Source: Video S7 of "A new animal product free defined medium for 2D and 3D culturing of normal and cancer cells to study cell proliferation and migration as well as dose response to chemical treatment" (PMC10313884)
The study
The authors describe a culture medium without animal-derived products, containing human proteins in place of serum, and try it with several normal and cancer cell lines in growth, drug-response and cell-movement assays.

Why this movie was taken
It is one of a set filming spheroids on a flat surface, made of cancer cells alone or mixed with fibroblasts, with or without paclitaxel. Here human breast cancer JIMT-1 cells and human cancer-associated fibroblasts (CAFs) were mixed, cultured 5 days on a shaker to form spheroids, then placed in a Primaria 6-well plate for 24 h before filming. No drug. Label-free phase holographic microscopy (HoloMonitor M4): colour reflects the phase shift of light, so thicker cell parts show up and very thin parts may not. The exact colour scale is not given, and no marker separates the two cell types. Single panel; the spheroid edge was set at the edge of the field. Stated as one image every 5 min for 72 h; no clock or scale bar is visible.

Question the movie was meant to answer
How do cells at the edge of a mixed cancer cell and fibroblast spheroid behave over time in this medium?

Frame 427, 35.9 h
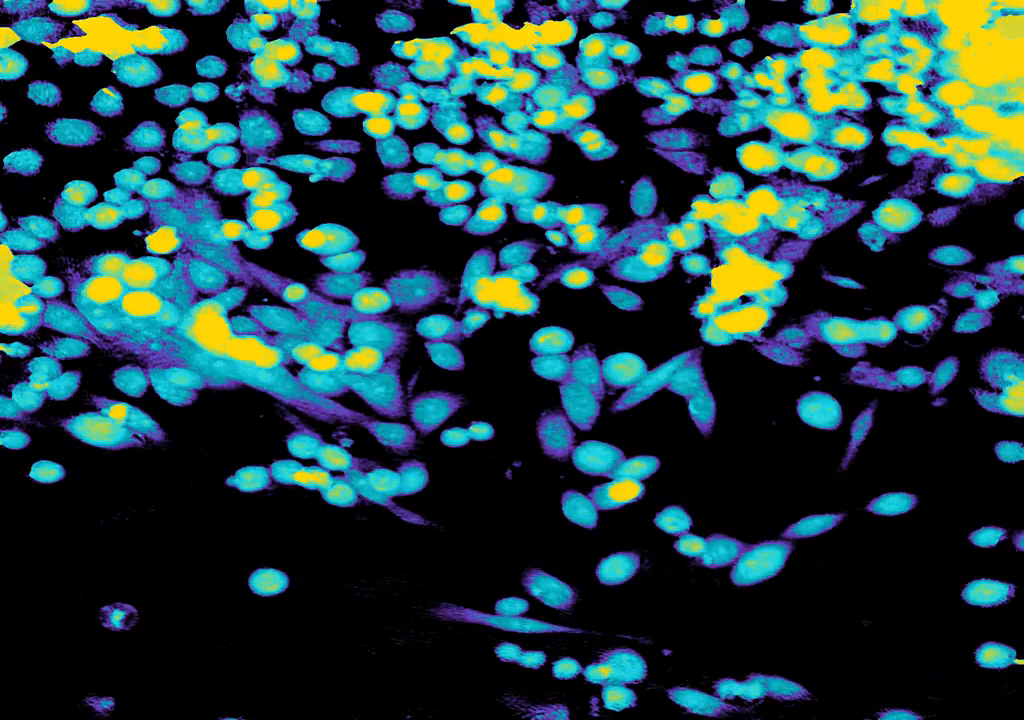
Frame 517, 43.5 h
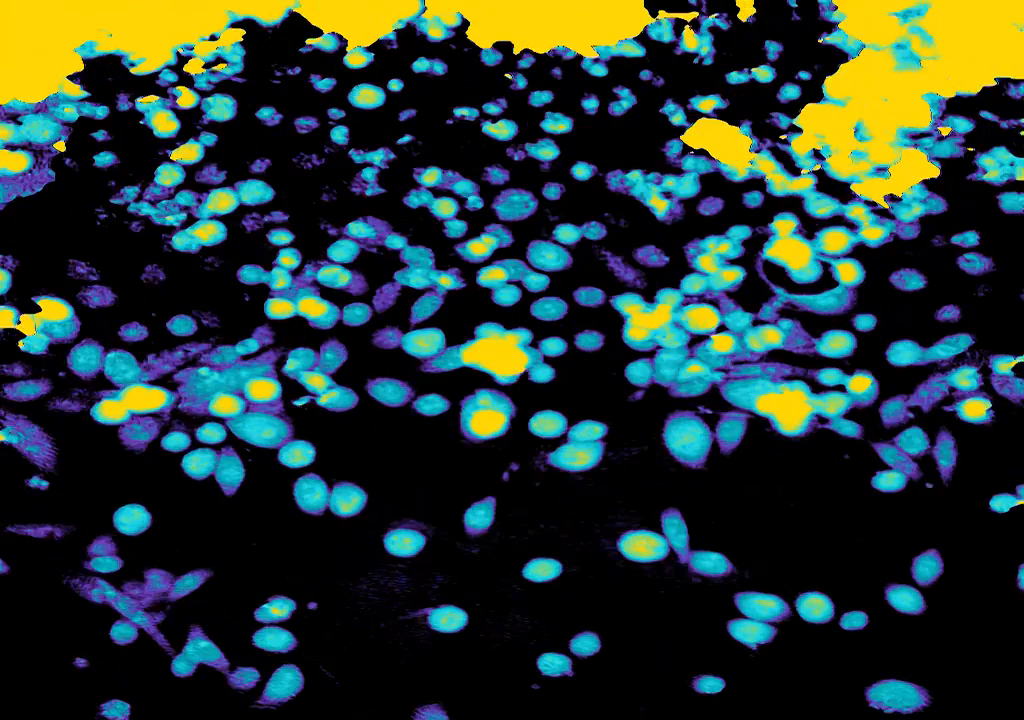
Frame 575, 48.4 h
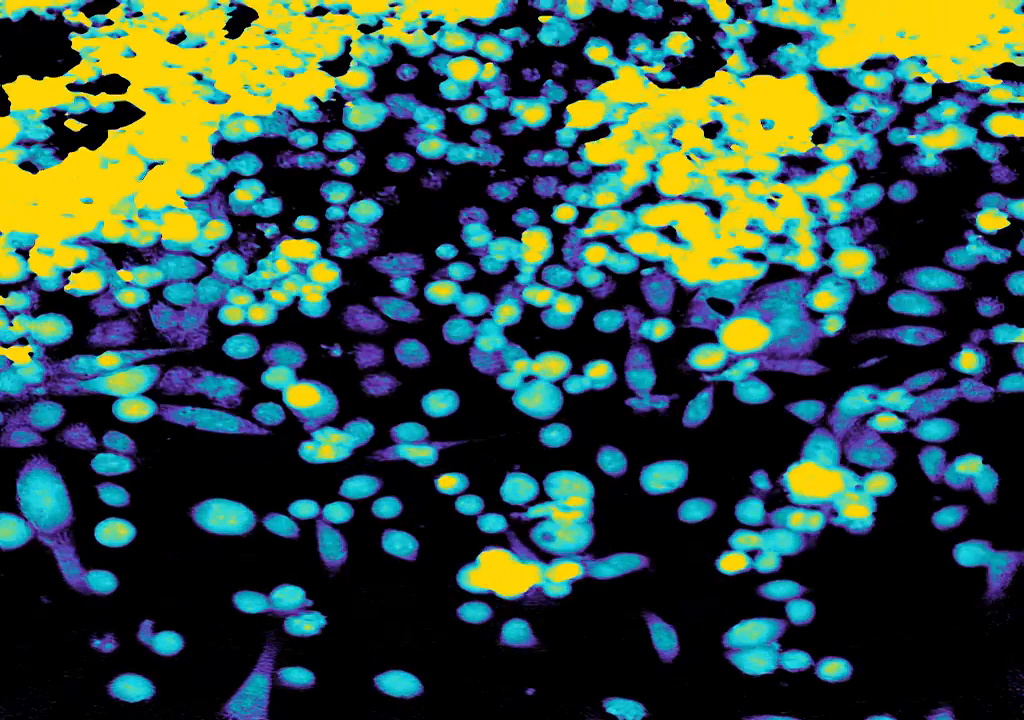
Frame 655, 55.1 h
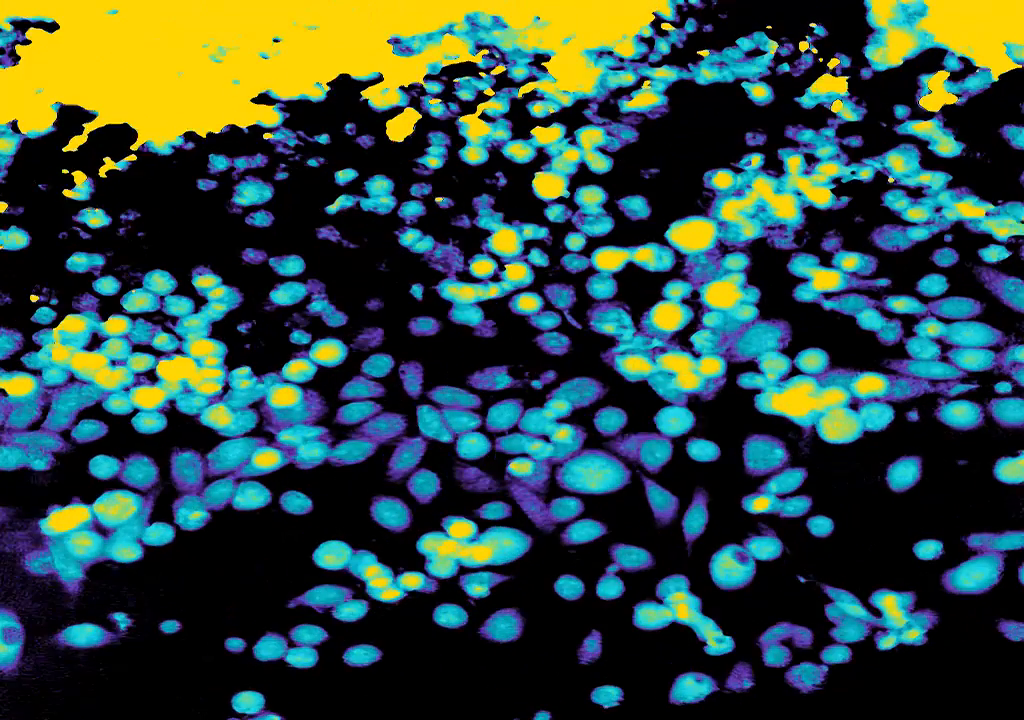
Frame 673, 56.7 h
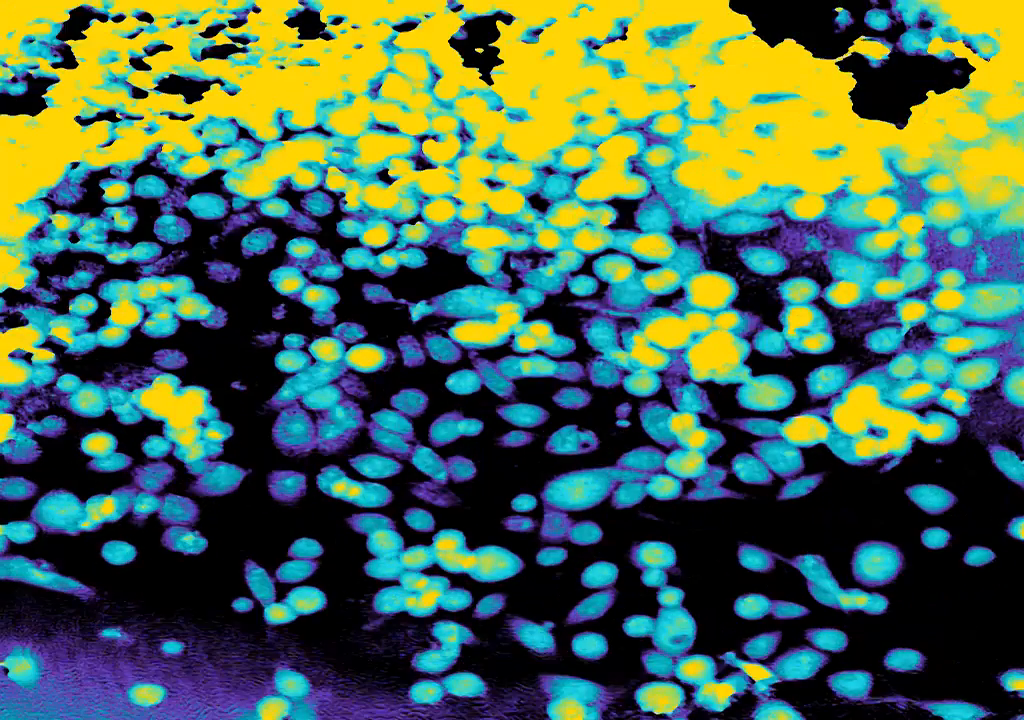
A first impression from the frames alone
A crescent-shaped cell bounds a large clear space and cradles thick cells, and holes later appear in a broad flat cell in the same area. Seen: at 43.2-45.2 h a thin curved cell encloses a smooth oval space with thick rounded cells pressed into one side. At 48.4, 49.3 and 51.4 h a broad flat cell there contains one or more smooth-edged gaps with thick cells on it. Inference: this could be a giant vacuole, an early or failed cell-in-cell event (entosis or engulfment), or a hole opened in a flat sheet by tension. Ring-shaped cells also occur in the JIMT-1-only spheroid according to the notes, so it need not involve fibroblasts. Cell engulfment at a spreading spheroid edge would be unexpected here.

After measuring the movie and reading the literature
Crescent cells around long-lived, water-like spaces
At the edge of a spreading breast cancer and fibroblast cluster, one thin crescent-shaped cell stayed curved around a clear space for about five to six hours, and in a movie of the same cancer cells without fibroblasts one giant cell held a clear cavity that looked much larger two days later.

What cannot be settled comes first: no label or optical section exists, so whether the crescent's space is inside a cell is untested, and 0 of 2 main-movie events show a cell being taken in.

The structure itself is real. In the mixed spheroid movie a curved cell appears near the right-hand outgrowth at about 39-40 h, cups a clear space, and by 44.5-46 h forms an almost complete ring: a thin strap on the left, a thicker body below, tall rounded cells against the right. Of 1,613 closed dark spaces tracked, the median lasted one 10-minute step and 99% lasted five or fewer. This one ranked first at 37 steps, about six hours, of which about five clearly belong to the crescent; the later hole in the broad flat cell ranked second at 15 steps. Gradual change and smooth edges argue against a phase-unwrapping fault. Persistence does not say what the space is: a stable gap would score the same.

Its interior is almost at background, as expected of a watery vacuole or of bare plastic. The right-hand border is other cells, and after about 46 h the thin wall is lost among neighbours. The later hole goes against a vacuole: at about 49.2-49.4 h it is open to the outside between an arm of the flat cell and two small cells, one lying within it, and only later does a thin rim close it. These are probably two separate events.

The other movies give partial support. In JIMT-1 spheroids without fibroblasts (S5), one giant motile cell carries a cavity with a small round body in its outline in most clear frames. Early on the cavity is brighter than background, which places it within a thick cell. Its dark area was 766 px at 7 h and about 12,200 px at 62 h, but fell at 47-49 h and levelled after 58 h; the cell left the field or was damaged by unwrapping faults between, and thinning cytoplasm adds to the rise. In flat JIMT-1 culture (S4) at least two large cells hold smooth vacuoles at the end. Cavity cells thus occur in 2 of 5 other movies opened, both JIMT-1 alone, so fibroblasts are not required. No clear example was seen on coarse sheets of S8-S10.

The source paper does not report this. The form is known: water-density vacuoles in drug-treated engulfing MCF7 cells, entosis in untreated MCF7, giant vacuoles in suspended mammary cells. What is left is a JIMT-1 example and, in one cell, a long apparent enlargement. Confocal membrane and dextran labelling would test both.

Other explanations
1) Bare plastic or medium ringed by a curved cell and its neighbours: about 40% for the crescent, about 60% for the later hole, which was open at 585-587 before an arm and small cells closed it. Against, for the hole: a thin rim encloses it at 599-609. 2) Hole opened in a flat cell or sheet by tension: about 15% for the later hole and its two satellites, under 5% for the crescent; thin cytoplasm may be clipped, so it cannot be separated from a vacuole here. 3) Phase-unwrapping error: under 5% for the main objects (smooth edges, gradual change). Real unwrapping faults do occur in S5 (straight-edged wedges at 225, 305, 445-475). 4) Thick round cells lying over the crescent and not in it: likely for some of them; phase adds along the light path, so above and inside look alike. 5) Macropinocytic or methuosis-type vacuoles without engulfment: about 35% for the S4 and S5 cavities; S4 shows small multiple vacuoles and then larger ones.

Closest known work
Nearest opened: PMC10669708 (passages): doxorubicin-induced senescent p53-wild-type MCF7 cells engulf neighbours; the vacuole fills most of the cytoplasm, has the density of medium, persists 12-15 h, then shrinks over about 15 h. Same: label-free phase-type imaging, water-like crater. Differs: drug-treated there, untreated here; engulfment shown there, not here; the S5 cavity looked larger at 62 h than at 7 h. PMC5624876 (passages): entosis in adherent MCF7 and A431 at 1.5-2%, large entotic vacuole, crescent nucleus, inner cell degraded in 9 of 13 and released in 4 of 13. Same: untreated adherent breast cancer cells; differs in line, and swelling over days is not in the passages read. PMC11542918 (passages): giant unilocular vacuole in suspended MCF10A after actin disruption; similar form, no actin drug here. PMC4329815 and PMC7563411: abstracts only. Left as new: only the JIMT-1 example and the long apparent enlargement in one S5 cell.

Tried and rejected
A seeded flood-fill failed because a crescent's centroid lies outside it ('lost' at once); replaced by overlap tracking of all closed dark patches. S5 cavity, threshold 200, all values, hours: px: 7.2: 766; 13.7: 937; 17.0: 1905; 18.7: 1969; 40.3: 3473; 41.2: 4146; 42.8: 5301; 45.3: 5283; 47.0: 3594; 48.7: 3940; 52.0: 5284; 53.7: 7559; 57.0: 11191; 58.7: 11759; 60.3: 12666; 62.0: 12223; 63.7: 12244. Against steady growth: a fall at 47.0-48.7 h and a plateau after about 58 h. Frames 71 and 117 gave no region at 200; the 18.7 h frame (225) has an unwrapping wedge; the 60.3 h shape is notched (solidity 0.63). Threshold 300 leaked into background in 8 of 19 frames. Background in the S5 patch itself rose to 4.9 at 52 h. Between about frames 305 and 475 the cell is cut by the field edge or by unwrapping faults, so identity across that gap is inferred. Part of the rise is cytoplasm thinning over the cavity. No pixel size is given, so no micrometres. A need for fibroblasts is not supported: the clearest cavity is in JIMT-1 alone.

